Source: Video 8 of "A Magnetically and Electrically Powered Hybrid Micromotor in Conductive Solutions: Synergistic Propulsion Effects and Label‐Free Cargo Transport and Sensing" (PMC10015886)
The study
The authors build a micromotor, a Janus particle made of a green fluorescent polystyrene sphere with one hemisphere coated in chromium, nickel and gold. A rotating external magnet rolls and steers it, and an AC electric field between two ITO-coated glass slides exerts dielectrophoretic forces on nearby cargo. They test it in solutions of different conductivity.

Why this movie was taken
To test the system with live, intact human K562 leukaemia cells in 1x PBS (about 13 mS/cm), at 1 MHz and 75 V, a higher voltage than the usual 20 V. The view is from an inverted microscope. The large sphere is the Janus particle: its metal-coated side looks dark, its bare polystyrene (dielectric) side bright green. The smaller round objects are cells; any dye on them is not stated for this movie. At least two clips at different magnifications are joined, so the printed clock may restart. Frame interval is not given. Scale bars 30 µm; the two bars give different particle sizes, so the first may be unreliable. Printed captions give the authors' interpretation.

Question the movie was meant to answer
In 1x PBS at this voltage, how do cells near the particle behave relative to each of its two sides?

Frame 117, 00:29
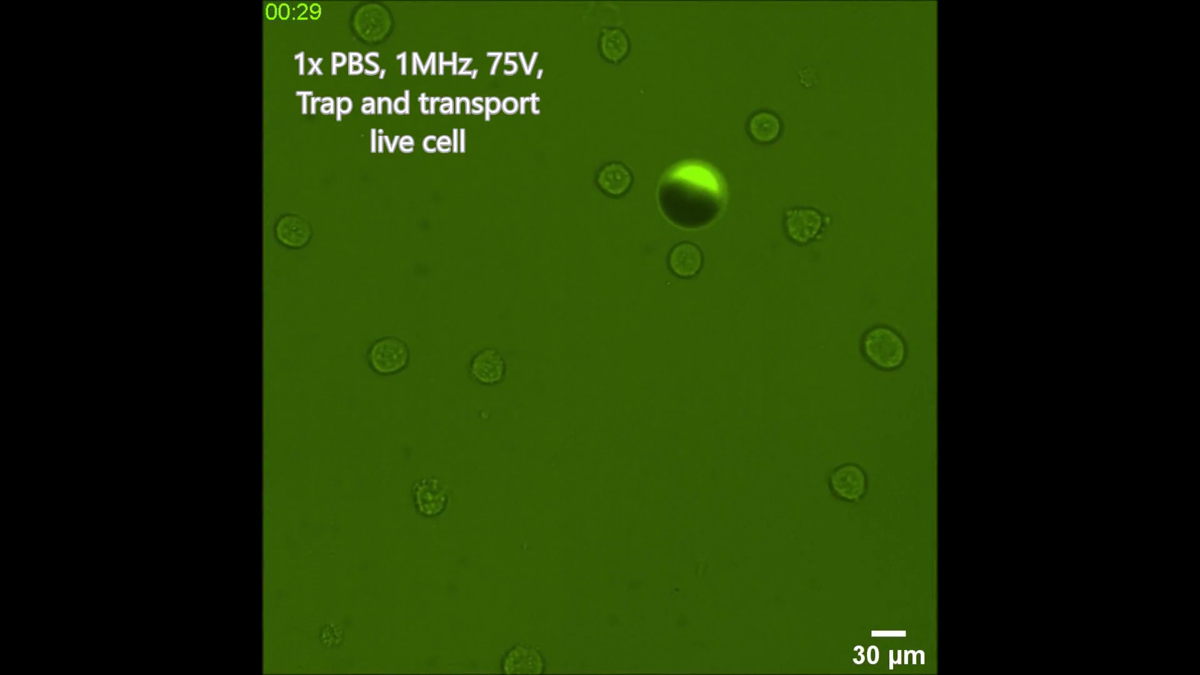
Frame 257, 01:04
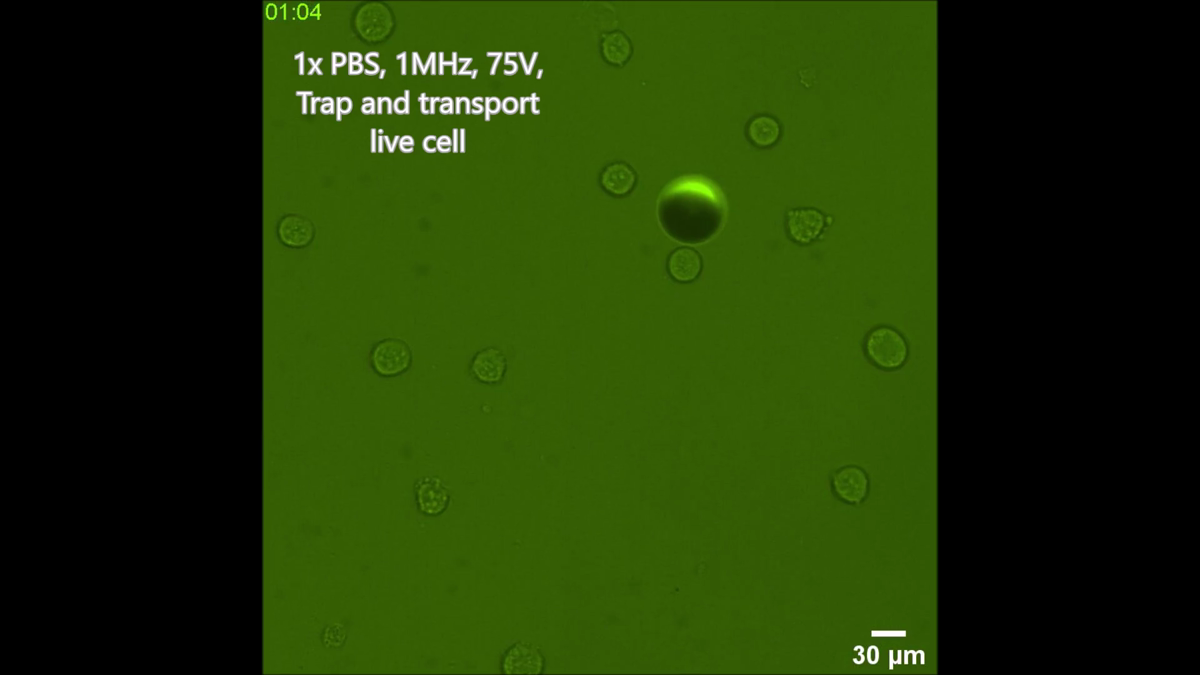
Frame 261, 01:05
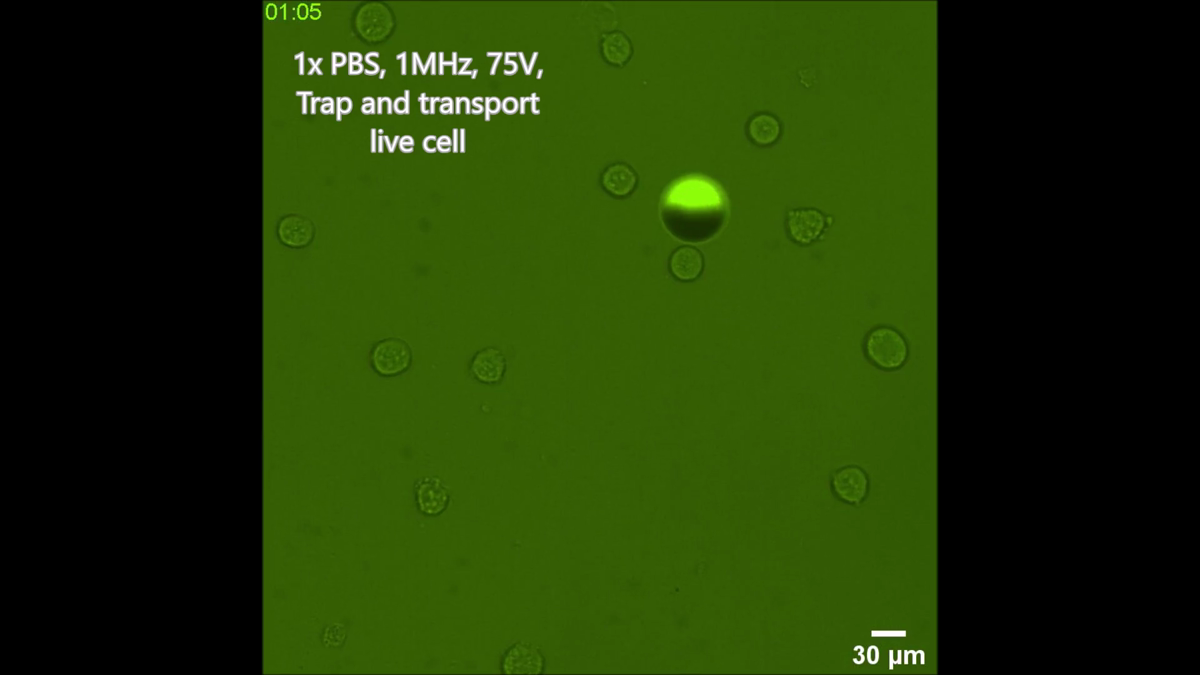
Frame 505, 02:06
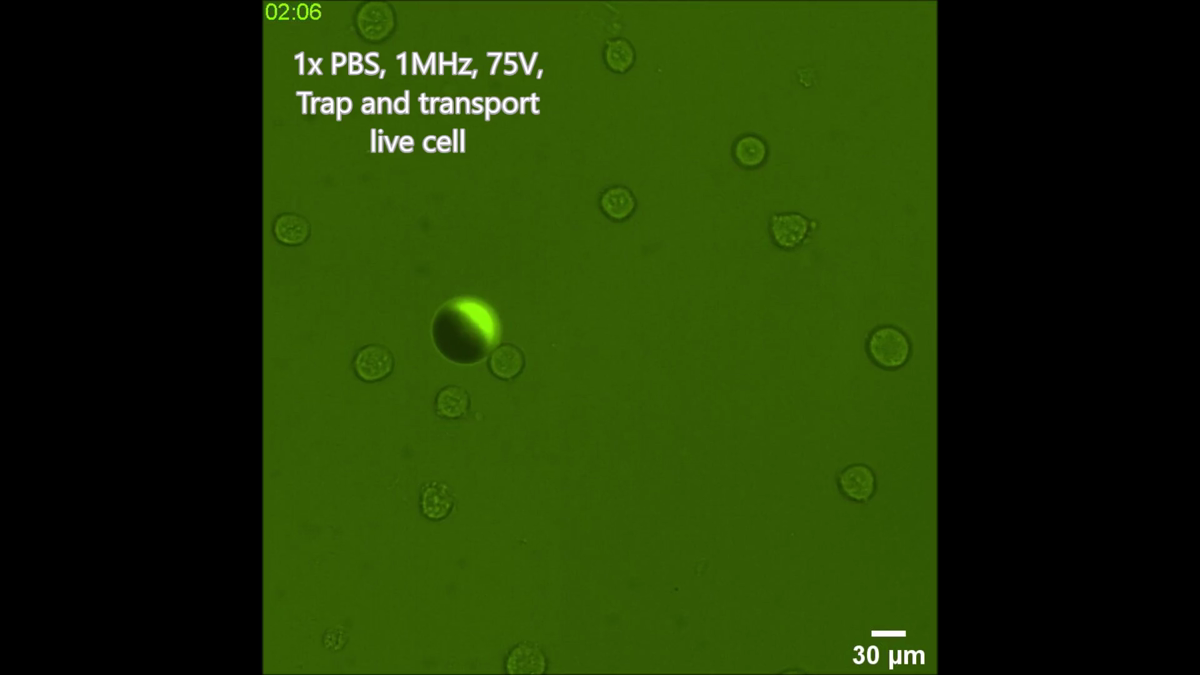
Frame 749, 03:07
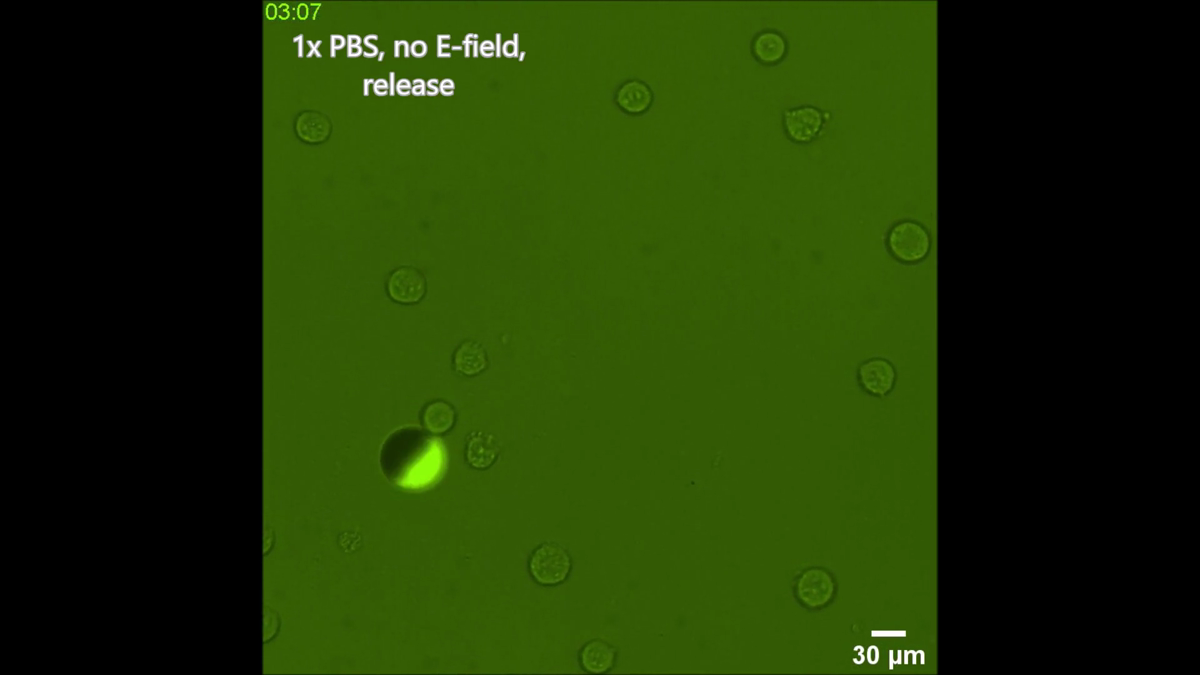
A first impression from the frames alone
During transport the cell stays at a fixed place beside the particle instead of being rolled around it, unlike the later unpowered period. Seen: at 01:37 and 01:51 the carried cell sits at almost the same offset, in focus, on the trailing metal flank, although the pair has moved about two particle diameters. Around 02:58, with the field off by caption, the same cell instead passes to the other side of the turning particle, defocused as if lifted. Inference: if the particle rolls over that distance, it turns through a large part of a revolution. A cell glued to its surface would circle with it. A cell that stays put while the surface slides past needs a holding force fixed in space, as a weak-field pocket beside the metal would give. This separates trapping from adhesion better than following alone. By 02:05 the metal has swung away while the cell stays put near the metal-polystyrene boundary, which also argues against a rigid bond.

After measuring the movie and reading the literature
Carried cell rides beside rolling bead, power on or off
In one recording, one leukaemia cell stays beside a rotating half-metal bead without circling with it while the power is on, but the same cell also trails the bead for about 70 seconds after the power is cut and is flipped across it only twice, so riding alongside does not by itself prove an electric trap.

What is missing comes first. The cause is untested: field on and field off differ also in travel direction and particle orientation, the field state is known only from captions, and samples are 1 s apart, half the apparent 2-s rotation period. Everything below is one cell in one clip.

The core observation holds. During captioned field-on transport the cell travels 156 px for the particle's 153, in contact. The particle's visible area alternates in 13 of 13 successive samples, while the cell's bearing departs from a smooth course by at most 4.3 degrees. The cell is not swung round with each turn.

The place is not fixed, however. Between the reader's two similar stills it swings from -54 to -32 and back to -60 degrees. It lies beside the metal pole in 15 of 15 samples, not directly behind. A sphere spinning about its metal-polystyrene axis hardly moves its pole, so geometry explains part of the steadiness. The source paper gives this reason, lowest shear and a field minimum at the pole, and its Fig. 6E already shows carried cells wandering off centre.

To test a rigid bond independently of spin, I estimated the 3D angle between cell and metal pole, which a bonded cell must keep constant. It rose from 14 to 119 degrees at frames 465-517, so a lasting bond is rejected. During the transport run alone it ranged over 21-58 degrees, which is only weak evidence. The same parked phase counts against a strong trap that follows the metal: the cell ended on the polystyrene side without visible repulsion.

The contrast with the unpowered period is overstated. For about 70 s after the captioned switch-off the same cell stayed with the particle, again without alternating (1.5-1.6 degrees). It crossed to the other side only twice, defocused, at 713-717 and 829-841, then separated after 849. Following was looser in the second stretch, 120 px against 170. Failure to co-rotate thus does not identify an electric trap.

What does differ is position: metal side in 15/15 field-on samples, polystyrene side in 49/57 field-off samples. That favours a field-assisted hold without proving it.

Three of four other movies show metal-side riding by eye; none shows the tow. In the separate no-field clip another cell was dragged only slightly. Towing by rolling magnetic bodies is known (PMC13430672). The decisive test is the same cell, rotation and travel direction, with the field toggled, filmed at several frames per turn.

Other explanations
1. Rigid bond to the JP for the whole field-on period: a bonded cell keeps a constant 3D angle to the JP axis whatever the spin or sampling. It went 14 to 119 degrees at 465-517: rejected, about 3%. For the 389-445 transport run alone the test is weaker: 21-58 degrees, SD 11, with tilt estimated only from bright area, and a bond near the spin axis would not circle. A temporary near-pole bond there is not strictly excluded, about 7%.
2. Flow or sliding contact throughout, no electric hold: for, the field-off tow without co-rotation; against, the cell's metal-side position only with field on, and only slight drag in the separate no-field clip. About 30%.
3. Transient stickiness left by the 75 V exposure: for, about 70 s of following and a half-turn crossing within 1 s; against, only 2 crossings although the JP keeps alternating, and detachment by 849. About 20% as a contributor.
4. Field state not as captioned: the JP loses alignment at about 549-569, against. Under 10%.
5. Tracking, splice or drift artefact: overlays good, stage jump and drift handled. Under 3%.

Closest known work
Nearest for the field-on part: PMC10015886 (source, opened): pole trapping, low shear there, off-centre wander. What is left: the per-sample non-co-rotation and parked-phase mismatch for one cell.
Nearest for the field-off part: PMC13430672 (opened by passages): rolling magnetic platelets tow passive 3.3 micron beads by microvortices without an electric trap, some on cycloidal paths. What is left: one live cell towed by a sphere at about 30 rpm and carried across it twice.
PMC5709445 (opened by passages): dielectrophoretic shuttles rolled by a rotating magnet carry colloids and E. coli; cargo is released when the field is off, rather than towed on.
Abstracts only: PMC5823901 (electric Janus carrier), PMC11767921 (simulated rotating sphere vortex catching a cell), PMC12168594 (rolled Janus particle with capsules).

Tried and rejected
Against the reader's reading: bearing wandered 28 degrees; the cell was beside the pole, not trailing; field-off following also lacked co-rotation; the parked cell did not follow the metal. Against mine: the field-off cell covered only 120 px for the JP's 170 in one stretch; the separate no-field cell was barely dragged; the first crossing fits half a turn of co-rotation with a stuck cell; at 669 the JP briefly backed up and the cell was 134 degrees from trailing.
Three particle trackers failed and the first cell tracker was wrong; all replaced. Cell positions at 717-729 and 833-841 are partly hidden. A full-turn test from surface marks was not done, and sampling at 1 s is half the rotation period; the constant-angle test avoids both but relies on tilt estimated from bright area. Sub-second tracking in Video 6 was not done.

